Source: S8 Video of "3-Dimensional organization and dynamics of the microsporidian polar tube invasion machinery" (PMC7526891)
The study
The authors use serial block-face electron microscopy and high-speed light microscopy to study the polar tube of microsporidia, single-celled intracellular parasites. The tube is coiled inside the dormant spore and, once triggered, is fired out to carry infectious cargo into a host cell.

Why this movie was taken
It is one of the recordings of individual germination events made in three human-infecting species, here Encephalitozoon hellem. Spores were purified from Vero cell culture, so no host cells are needed in the assay. They were triggered in vitro with germination buffer (salts plus 5% hydrogen peroxide, pH 9.5) at 37°C on a poly-L-lysine-coated slide. Imaging is label-free phase contrast with a 60x oil objective, in a single panel; there are no fluorescent markers or colours. The camera ran at 14-50 frames per second (the exact rate for this movie is not stated). A clock in seconds is printed at top left. Scale bar 10 µm. The file may open with black frames.

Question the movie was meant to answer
How does the polar tube of this spore behave over time during germination in vitro?

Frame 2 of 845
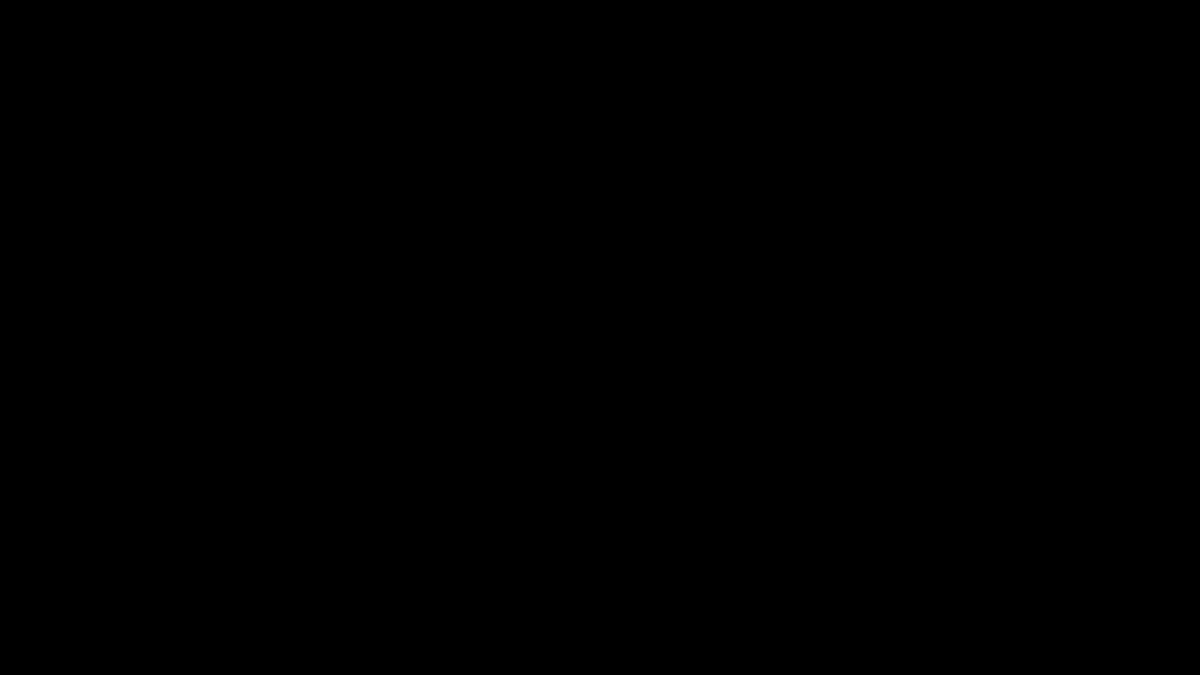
The system is the spore of *Encephalitozoon hellem*, an obligate intracellular parasite that infects humans. A dormant spore has a tough coat of protein and chitin, thinnest at the apical end. Inside, the polar tube runs back from an anchoring disc at that apex and then coils around the spore contents, with a posterior vacuole behind and the infectious sporoplasm, including its nucleus, still to be delivered. From other work, germination is thought to begin when water enters and osmotic pressure builds. The tube then bursts through the apex, probably turning inside out as it lengthens, and carries the sporoplasm through its lumen, in nature into a host cell. The tube is reported to come out in under half a second in this species, and in about 1.6 s in *Anncaliia algerae* (PMC10381864), which is why fast imaging is needed.

Here alkaline salts and peroxide replace the natural trigger and no host cell is present, so the recording tests what the spore does by itself: when it fires, how fast and how far the tube extends, what path it takes, and whether cargo emerges.

The spore's present state cannot be read, because this opening frame is black and carries no image. Whether it is still dormant or already firing must wait for the first visible frames.

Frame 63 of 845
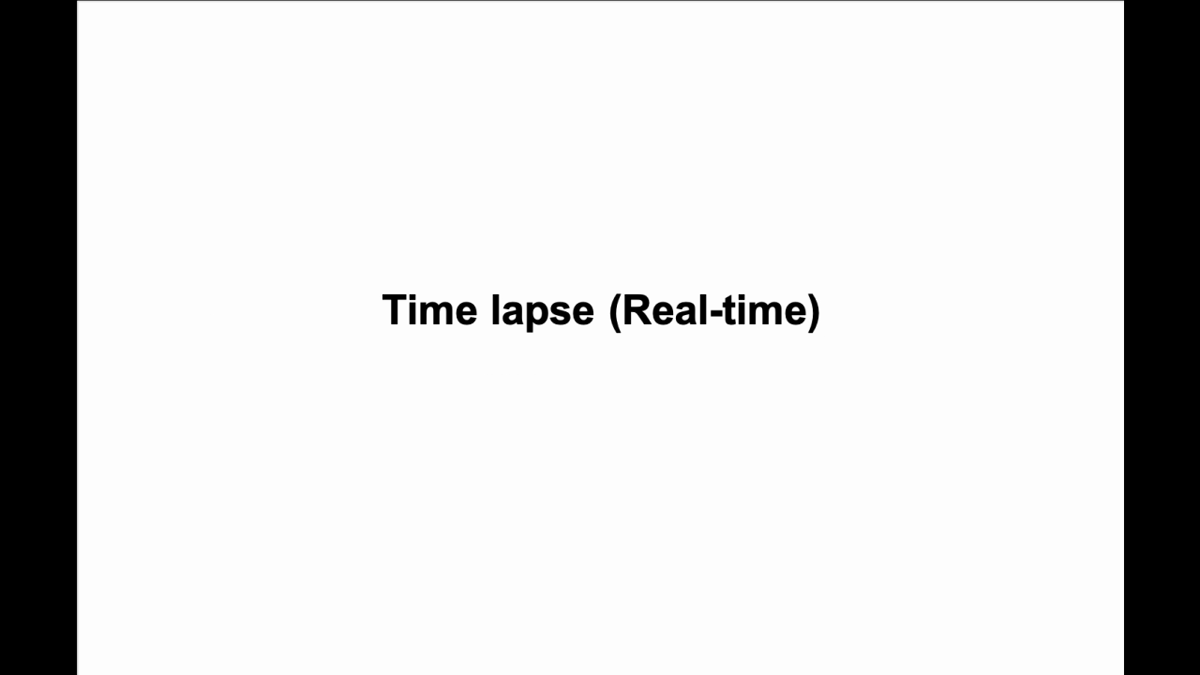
The spore is still unseen, but the authors' title cards name this as an incomplete germination event in *E. hellem* and say the next section plays in real time. That sharpens the question: this spore should begin to germinate but fail to finish, and the titles do not say which step fails. The tube might stall before reaching full length, or it might extend fully while the sporoplasm never leaves its tip.

Either failure would be informative, because firing the tube and moving cargo through it may place different demands on the spore. Possible causes, all guesses for now, include too little internal pressure, a leak through the coat or tube, or a nucleus and sporoplasm that jam in a lumen much narrower than they are. In nature, a spore that fired without delivering its cargo would probably have lost its one chance to infect.

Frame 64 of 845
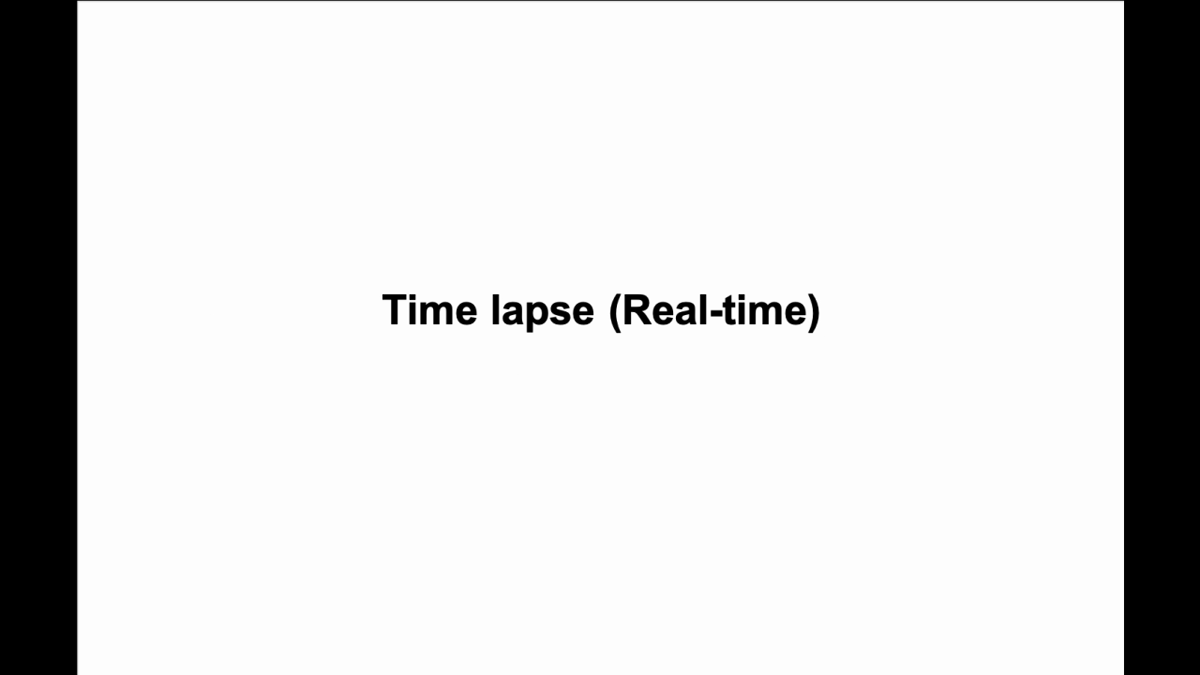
The spore is still out of view, because the real-time title card is unchanged from the previous frame, so this interval says nothing about whether the *E. hellem* spore is dormant, swelling or already firing. No biological time has been recorded yet, and the possible failure steps raised earlier, a stalled tube or undelivered cargo, remain equally open. Once the spore appears, the first thing to establish is whether its tube is still packed inside; only then can the start of firing, and the point at which germination fails, be placed on the movie's own clock.

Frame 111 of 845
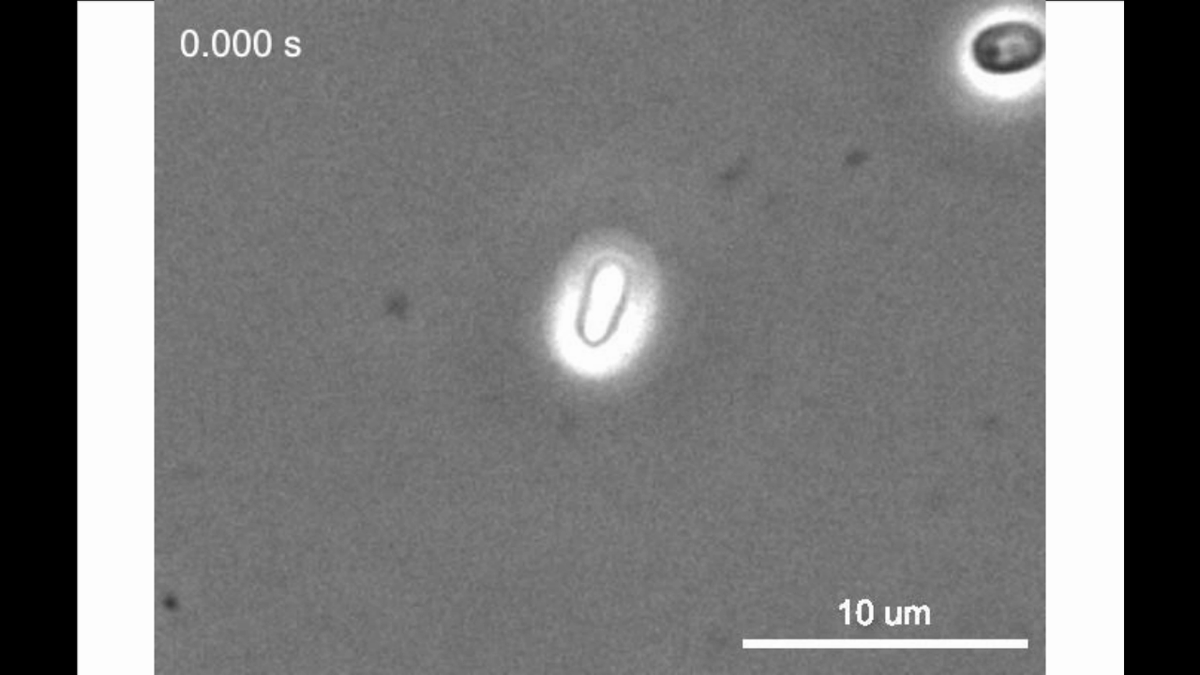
The *E. hellem* spore is still loaded at the start of the clock, with no polar tube visible outside it, so recorded firing has not begun at 0.000 s. Its body, roughly 3 µm long and 1.5 µm wide, is smooth-edged and uniformly phase-bright. In other work this refractility marks dense, tightly packed contents behind an intact coat. The coiled tube and sporoplasm are therefore probably still inside, although phase contrast does not resolve them and neither end can yet be identified as apical.

Osmotic pressure may already be building without visible sign, since a stiff coat could hold it with little swelling.

A neighbouring body, probably another spore, is phase-dark with a mottled interior. It may have germinated earlier or lost its contents through a damaged coat, but no tube is visible beside it, so an immature or dead spore is equally possible. It offers a useful contrast: if the central spore discharges, its refractility should fall.

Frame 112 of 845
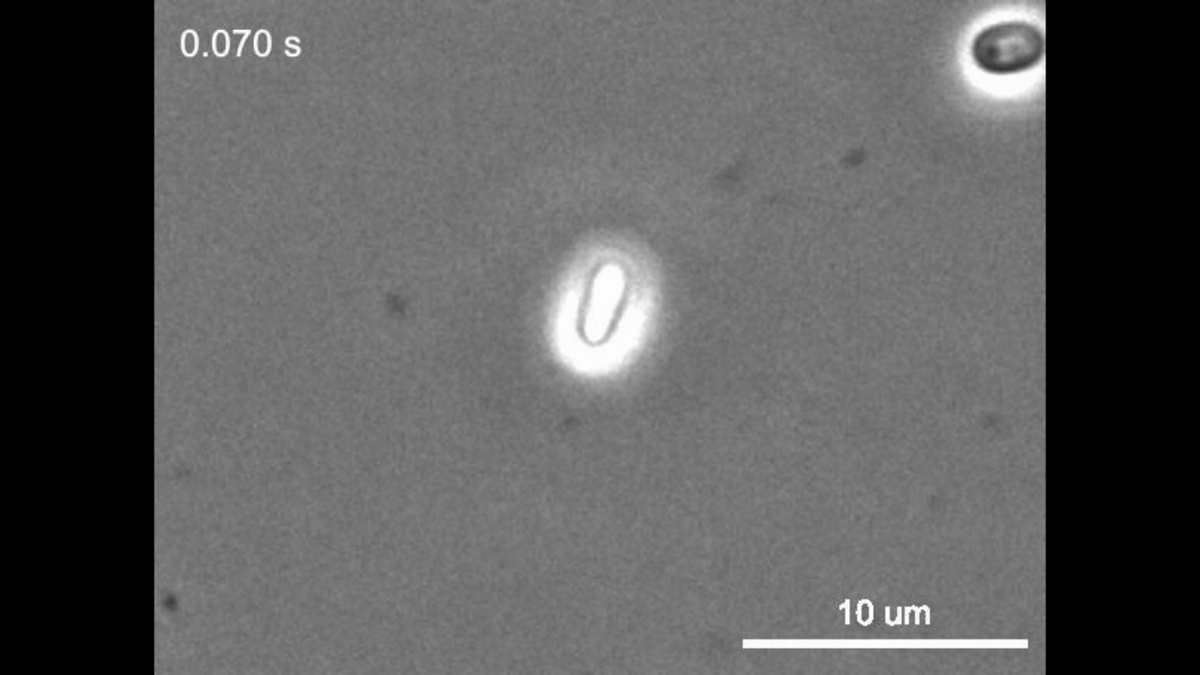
The *E. hellem* spore remains loaded at 0.070 s: its body is as phase-bright as before, its outline is unchanged, and no polar tube has emerged from either end. The coat and apex therefore appear to be holding, with no sign yet that dense contents have escaped. The dark neighbour is also unchanged.

This short wait says little about whether pressure is already rising inside, because a stiff coat could hide it. It does set a useful limit on timing. The clock advanced 0.070 s in one movie frame, about 14 frames per second if each recorded image is shown once, the slow end of the authors' range. In this species the whole tube is reported to come out in under half a second (PMC10381864), so it could lengthen by many micrometres between consecutive images, and the moment of apical rupture may be caught only to within about 70 ms.

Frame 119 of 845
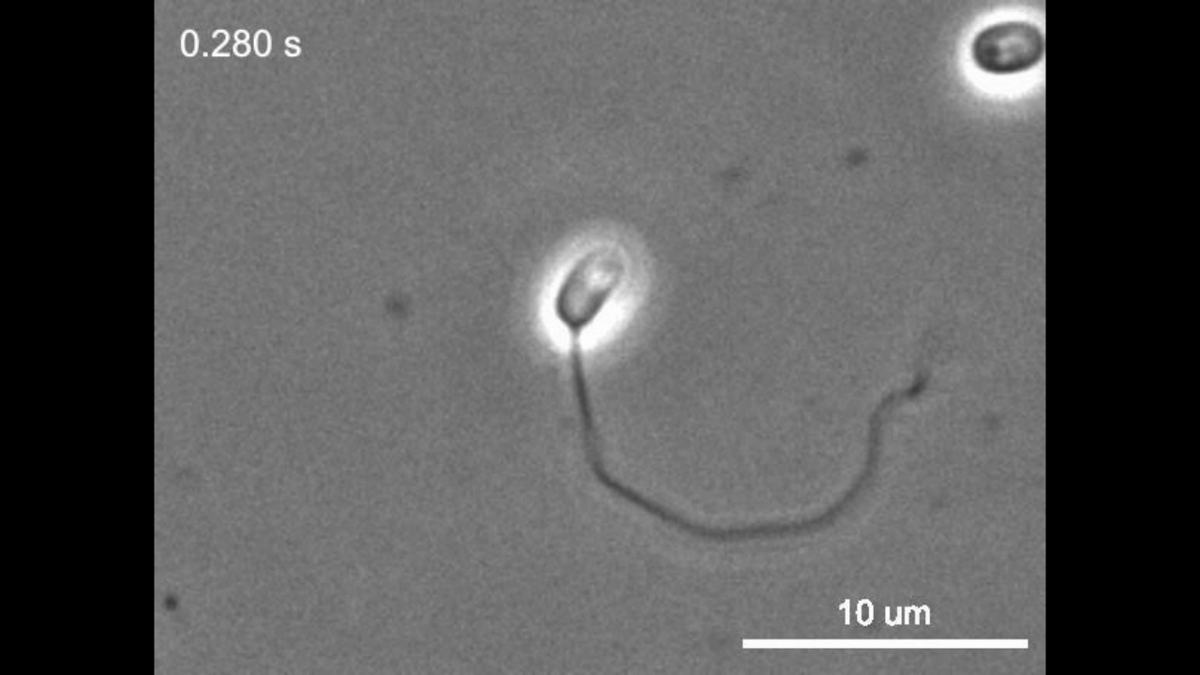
The *E. hellem* spore has fired. Its apex ruptured between 0.140 and 0.210 s, and the tube was already about 10 µm long at 0.210 s and about 20–21 µm at 0.280 s. That is roughly 150 µm/s over the last interval, with no stall yet. The end bearing the tube is now identifiable as apical.

The first bend, about 5 µm from the spore, stays put while new tube appears beyond it. This fits lengthening at the tip by eversion, as proposed from other work, better than a rigid tube being pushed out from its base. The curved path probably reflects drag or contact with the slide.

The spore turns by about 20° and shifts by more than half a micrometre, and much of its refractility is lost, as predicted for discharge. Dense contents have probably left or been diluted by incoming water. A bright remnant persists toward the posterior end, perhaps the vacuole or undelivered cargo. The small dark kink near the tube tip is not emerging sporoplasm, because a fainter stretch of tube continues a little beyond it; the tube probably turns out of the focal plane there.

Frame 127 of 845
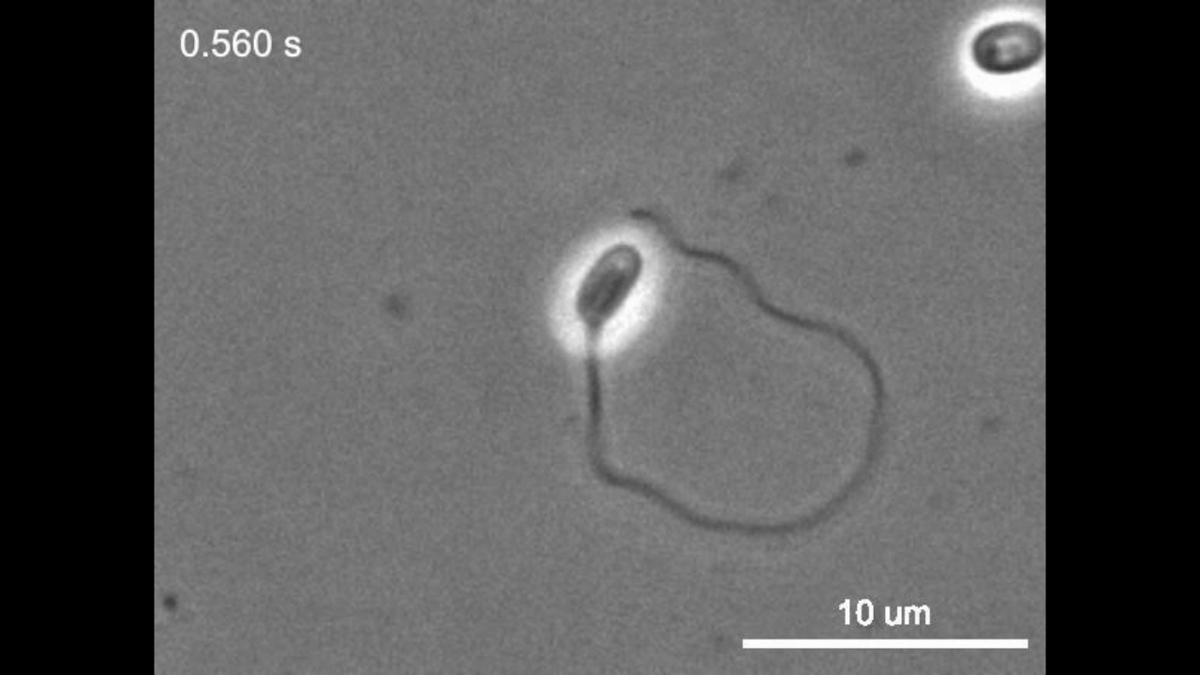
The polar tube has slowed sharply, and the spore has spent most of its visible refractile contents. The tube grew from about 20 µm at 0.280 s to about 26 µm at 0.350 s, roughly 80–90 µm/s. It is about 29 µm long at 0.490 s and little longer at 0.560 s. Falling pressure, added resistance or exhaustion of the stored tube could explain the slowing. In a complete *E. hellem* event from the same study (S4 Video) the tube was about 53 µm long within about 0.4 s of firing, so this looks more like a premature stall than full extension, unless this spore held a shorter tube.

The bright posterior remnant fades over several steps, to about half its contrast by 0.350 s, and only a paler posterior patch, perhaps the vacuole, is left by 0.490 s. Contents probably moved into the tube or became diluted, but no sporoplasm droplet has appeared at the tip.

The distal tube then swept back toward the spore's posterior end, dipping out of focus at 0.420 s, while the spore shifted by about 0.7 µm and the first bend softened. The tube is therefore flexible, and that bend was not firmly anchored. Elastic recoil or flow could drive this sweep.

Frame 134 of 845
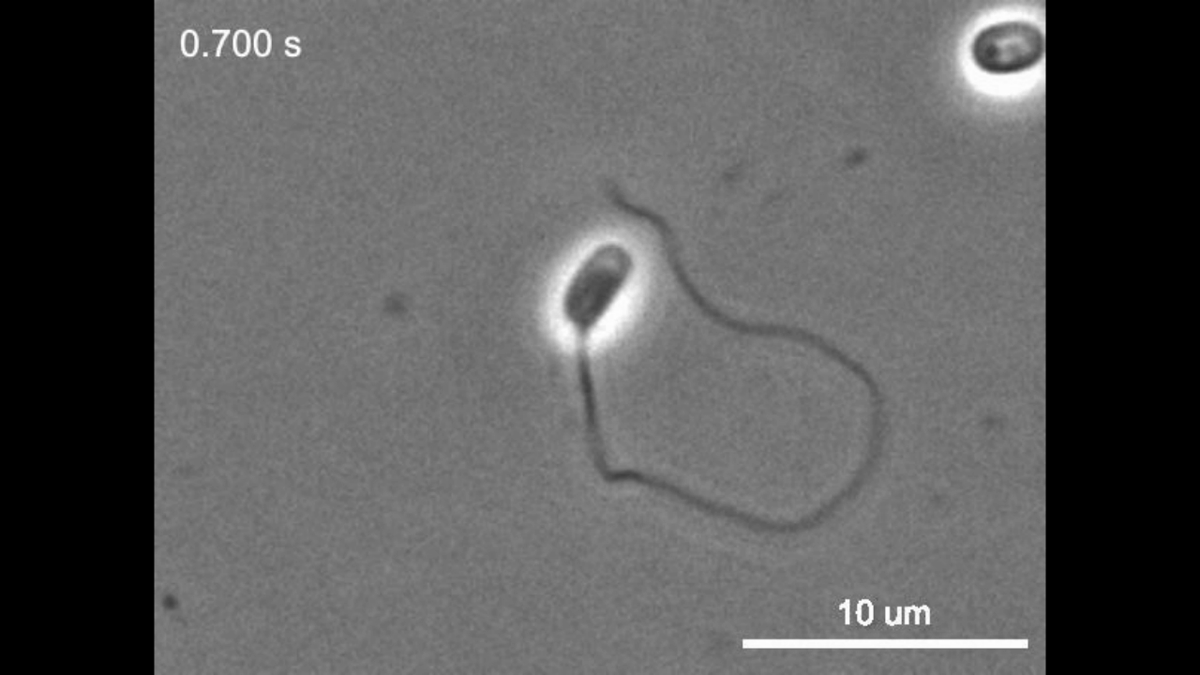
The spore has entered a post-firing phase in which its polar tube bends and sweeps while lengthening only slowly. The tube measures about 29–30 µm at 0.560 s and 30–31 µm at 0.700 s, a gain close to the tracing error. Its small distal waves merge into broader curves, and the tip swings past the spore's posterior end. Thermal bending, residual flow or elastic relaxation could each drive this; the tube itself has no known motor.

The first bend sharpens into an elbow by 0.630 s and tightens further by 0.700 s while staying nearly in place, although the spore shifts about 0.4 µm over the last step. That site may be weakly held by the slide or may be a softer stretch of wall. A kink could impede cargo, but it appeared after fast extension had ended, so it is unlikely to have caused the slowing.

The spore keeps its dark interior and pale posterior patch, and no sporoplasm is visible at the tip, which is faint and probably out of focus. The clock then holds at 0.700 s, so the later stillness is not biological arrest.

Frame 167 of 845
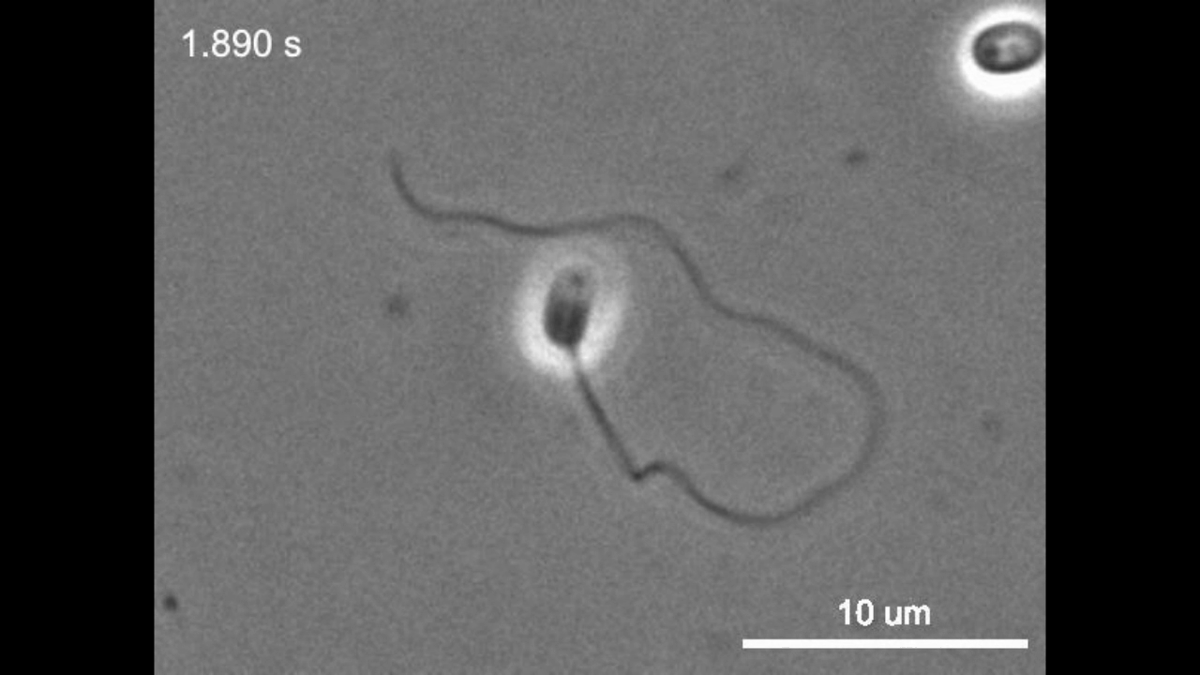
The polar tube is still being deployed, in a slow second phase. It grows from about 30 µm at 0.700 s to about 35 µm at 1.120 s and 37–38 µm at 1.890 s, averaging 6 µm/s and slowing.

Until 0.980 s a corner near the distal end stays in place while tube appears beyond it at about 9 µm/s, and the wide loop largely holds its position. That strengthens the case for eversion at the tip, probably driven by weak residual pressure, while the newest end swings freely.

The first bend tightens into a cusp and shifts about 1 µm as the spore pivots and probably tilts, its posterior end blurring. Growth beyond the cusp suggests that the lumen is not fully blocked there, though a narrowing could still stop bulky cargo. The spore's apical half stays dark. An *E. hellem* spore that has delivered its cargo also turns dark (S6 Video), so this darkness does not mark retained cargo. No sporoplasm droplet emerges at the tip.

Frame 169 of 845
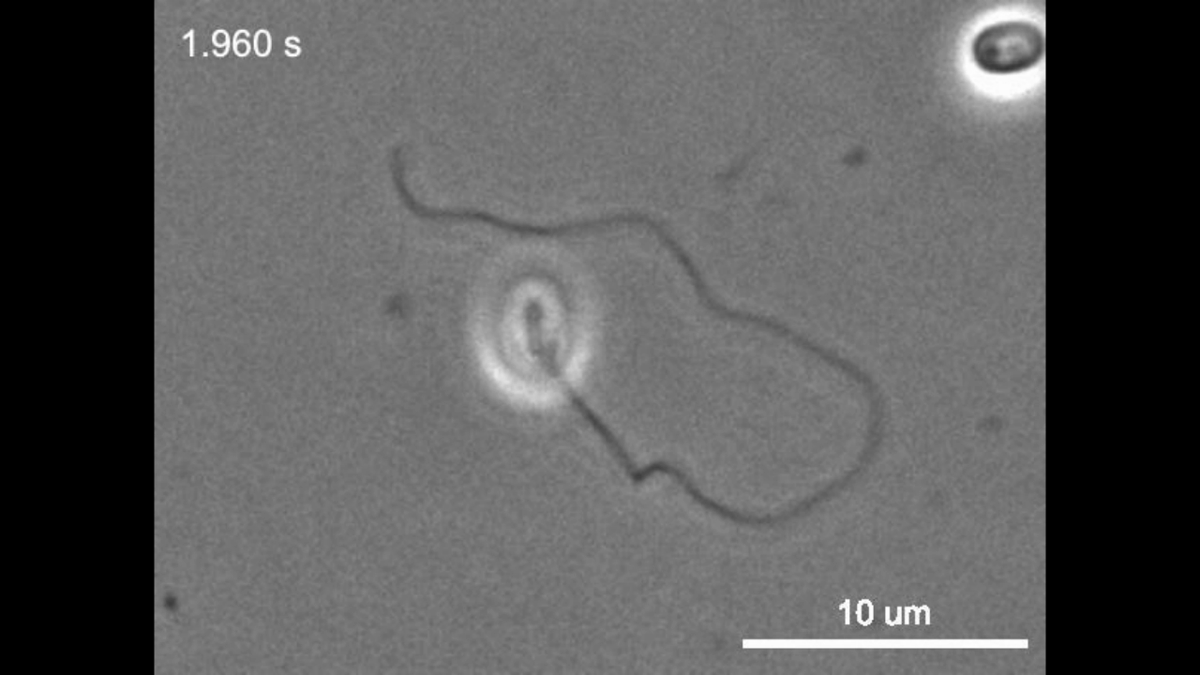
The spore body has swung abruptly on its own tube. In 0.070 s it moved about 1.4 µm sideways and left the focal plane, so its outline became concentric rings. The neighbouring spore and distal tube stay sharp, so the spore itself has lifted or tilted rather than the whole field drifting.

The cusp holds its place while the straight segment between it and the spore changes angle and looks shorter, as if tipping out of plane. The cusp is therefore acting as a hinge, probably held on the slide, while the spore is at most loosely attached.

Thermal motion should move a free body this size only a few tenths of a micrometre in that time. Elastic recoil as an adhesion let go is a plausible driver, as is a brief push from residual pressure.

The spore's paler interior is a defocus effect and not evidence of discharge. The tube gains no clear length and no sporoplasm appears at its tip.

